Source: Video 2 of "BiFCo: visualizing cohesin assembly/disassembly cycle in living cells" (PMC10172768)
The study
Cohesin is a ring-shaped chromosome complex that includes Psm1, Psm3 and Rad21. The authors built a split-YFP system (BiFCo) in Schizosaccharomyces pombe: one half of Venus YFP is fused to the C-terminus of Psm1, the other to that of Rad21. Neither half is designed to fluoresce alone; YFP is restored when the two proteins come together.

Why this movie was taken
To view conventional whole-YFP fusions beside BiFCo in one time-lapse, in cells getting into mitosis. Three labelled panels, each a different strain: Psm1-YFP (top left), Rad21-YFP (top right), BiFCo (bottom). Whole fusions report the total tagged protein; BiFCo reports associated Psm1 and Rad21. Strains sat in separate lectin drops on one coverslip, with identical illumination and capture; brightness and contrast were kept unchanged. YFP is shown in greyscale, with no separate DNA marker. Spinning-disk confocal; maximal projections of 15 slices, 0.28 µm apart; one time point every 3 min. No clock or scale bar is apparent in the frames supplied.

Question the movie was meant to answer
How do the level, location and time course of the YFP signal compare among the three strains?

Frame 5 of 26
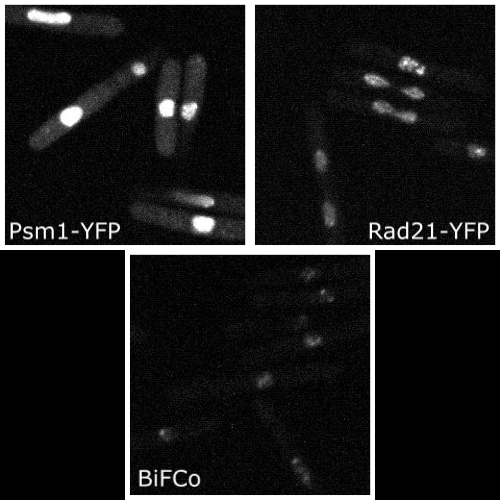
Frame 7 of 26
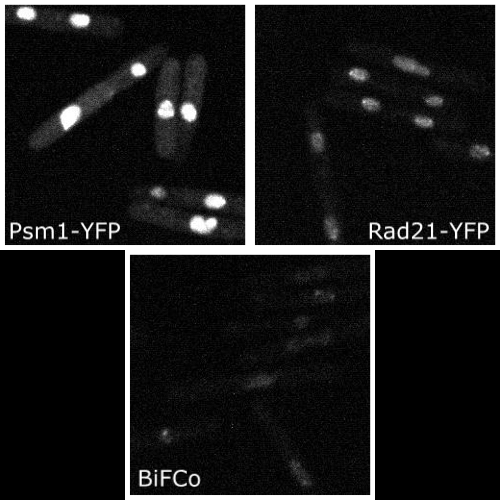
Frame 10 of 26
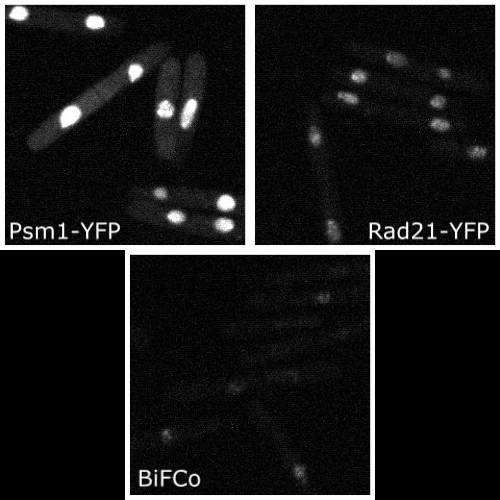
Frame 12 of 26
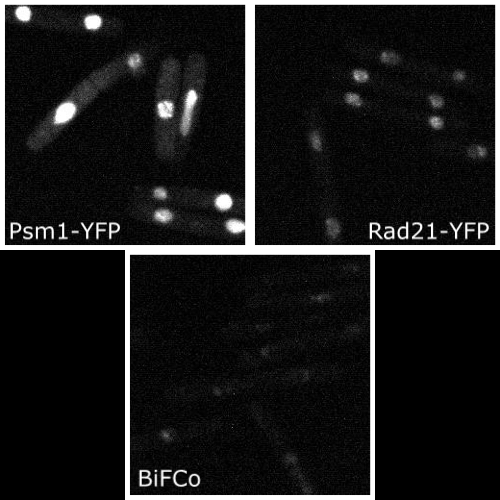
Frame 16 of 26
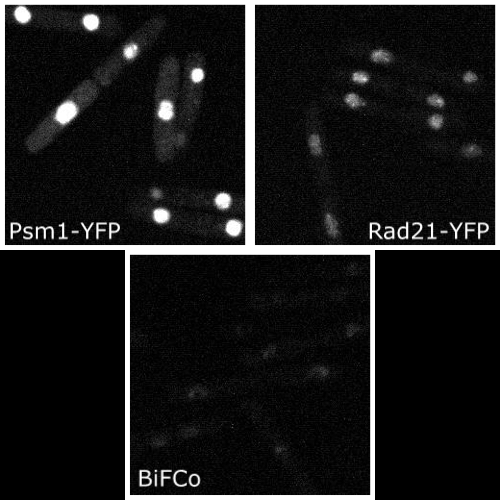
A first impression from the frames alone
Reconstituted Psm1-Rad21 signal disappears within minutes, although split Venus is usually regarded as hard to separate. Seen: foci blur, the nucleus stretches, and faint daughters remain. The notes measured a fall of half or more in the sum over both daughters in two well-resolved cells within 9 min, while two undivided nuclei lost at most about 15%. Known: reconstituted Venus in BiFC is generally considered effectively irreversible, and separase cutting Rad21 would leave its C-terminal part, carrying the Venus half, on Psm1. Inference: cleavage alone should not remove the light. The fast loss suggests rapid destruction of the Rad21 C-terminal fragment together with its Venus half, real reversibility of this BiFC pair, or dispersal below detection. Each would change how BiFCo is read as a reporter.

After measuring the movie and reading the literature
Split-YFP cohesin signal fades at anaphase
In some dividing fission yeast nuclei the glow from two joined halves of a yellow protein on cohesin fades, but once both daughters are added up only one of five cells here lost half, and the source paper already plots and explains the fade.

Cohesin holds sister chromosomes together until separase cuts Rad21. In the BiFCo strain one Venus half sits on Psm1 and the other on the C-terminus of Rad21, so cutting should leave both halves side by side. The first reader asked why the light then goes out.

What is untested comes first. No movie or figure opened has noncleavable Rad21, an N-degron, proteasome or separase mutant, a fragment blot through mitosis, or full-stack sums for this movie. The mechanism is therefore inference.

What is seen is smaller than claimed. Foci blur, nuclei stretch and dim daughters appear. With both daughters summed, 1 of 5 dividing cells (B) loses half or more within 9 min, reaching -66%. A loses about 30-40% over 15 min, E about 30%, F about 20% in crowded surroundings, and C does not fall at all. My first draft said C dropped on elongating; that came from a fixed aperture and is withdrawn. Sums in a capsule that grows with the nucleus, which also collects cytoplasm, do not fall in A, C or F. Before dividing, C drifted down by about 25%. Rad21-YFP sums measured in the same way were flat, doubled or fell by about 40% in three cells, so maximum projections are a poor basis for single-cell totals. Later recovery in A and B argues against bleaching alone.

In Video 1 the peak signal falls clearly in 2 of 3 divisions. In Video 3, with APC/C disabled, one of three cells splits its signal cleanly. Its sum dips by about 15-28% and then recovers, less than B but not far from A or E. All three cells brighten between frames 55 and 58, so the rise there is not evidence. The paper's own averages, n = 10 and n = 8 in Fig 2, are much stronger support for the fade than this movie.

Destruction of the cut Rad21 fragment with its Venus half remains the likeliest cause (about 60%), on budding yeast precedent and on the usual irreversibility of such complementation. Dispersal and projection loss are now a serious rival (about 25%).

None of this is new. The paper plots the drop (Figs 2, 4), shows the APC/C control, calls the interaction reversible in its Results, and in its Discussion answers the stability problem with N-end rule degradation. Those statements imply different mechanisms, which the paper does not separate. Pointing that out is useful to users of the reporter but adds little, so the score is low.

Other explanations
1. Dispersal or maximum-projection loss as main cause: about 25% (raised). For: C flat, capsule sums not falling in A, C, F, Rad21-YFP sums varying two-fold. Against: B falls in every measure, including the whole-cell box; the paper's sum-projection series (Fig 2A, 2C) also drop.
2. Real reversibility of this BiFC pair: about 10%. For: the paper's Results call it reversible. Against: GFP-family complementation is described as irreversible after maturation (PMC6597557). Not separable from destruction here.
3. Bleaching or focus: under 5% as main cause. C's 25% drift shows that it contributes. Against: different fading frames and later recovery.
4. Simple halving between two daughters: excluded for B by summing both. It does contribute to the paper's 68%, which followed one daughter.

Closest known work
Nearest: PMC10172768 (source, opened): same strain, movie, drop, puzzle, and two of the three explanations. What is left as new is only the two-daughter bookkeeping on five cells, which weakens the size of the drop.
PMC4769318 (opened): budding yeast Scc1 C-fragment on the Smc1 head, degraded through Ubr1 (citing Rao et al. 2001, not opened). Same proposed mechanism; other yeast, blots.
PMC6597557 (opened): GFP-family BiFC irreversible after chromophore maturation; no cohesin.
PMC2652428 (keyword passages only): first BiFC in fission yeast; no reversibility passage found.
PMC10654500 (abstract only): split-GFP complementation typically irreversible.

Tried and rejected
'Half or more within 9 min in two cells': 1 of 5. 'Undivided nuclei lost at most 15%': C lost about 25%. My own earlier claim that C drops on elongation: a single fixed aperture missed the stretched ends; withdrawn. My earlier use of A's whole-cell box and of the rise in Video 3: withdrawn. My first box for the Video 3 cell gave 13.3 to 6.8 at the split, which would have contradicted the control; a second box gave -12 to -16% raw and up to about -28% thresholded. Psm1-YFP as a conserved-sum control: saturated (554-860 pixels per frame). Rad21-YFP as that control: inconclusive. Growing-capsule sums include cytoplasm and are biased upward. Cell D leaves the panel before it can be followed through division. Video 1 has repeated frames and an intensity jump near frames 47-49. Its third division (lower cell, frames 85-97) could not be resolved well.

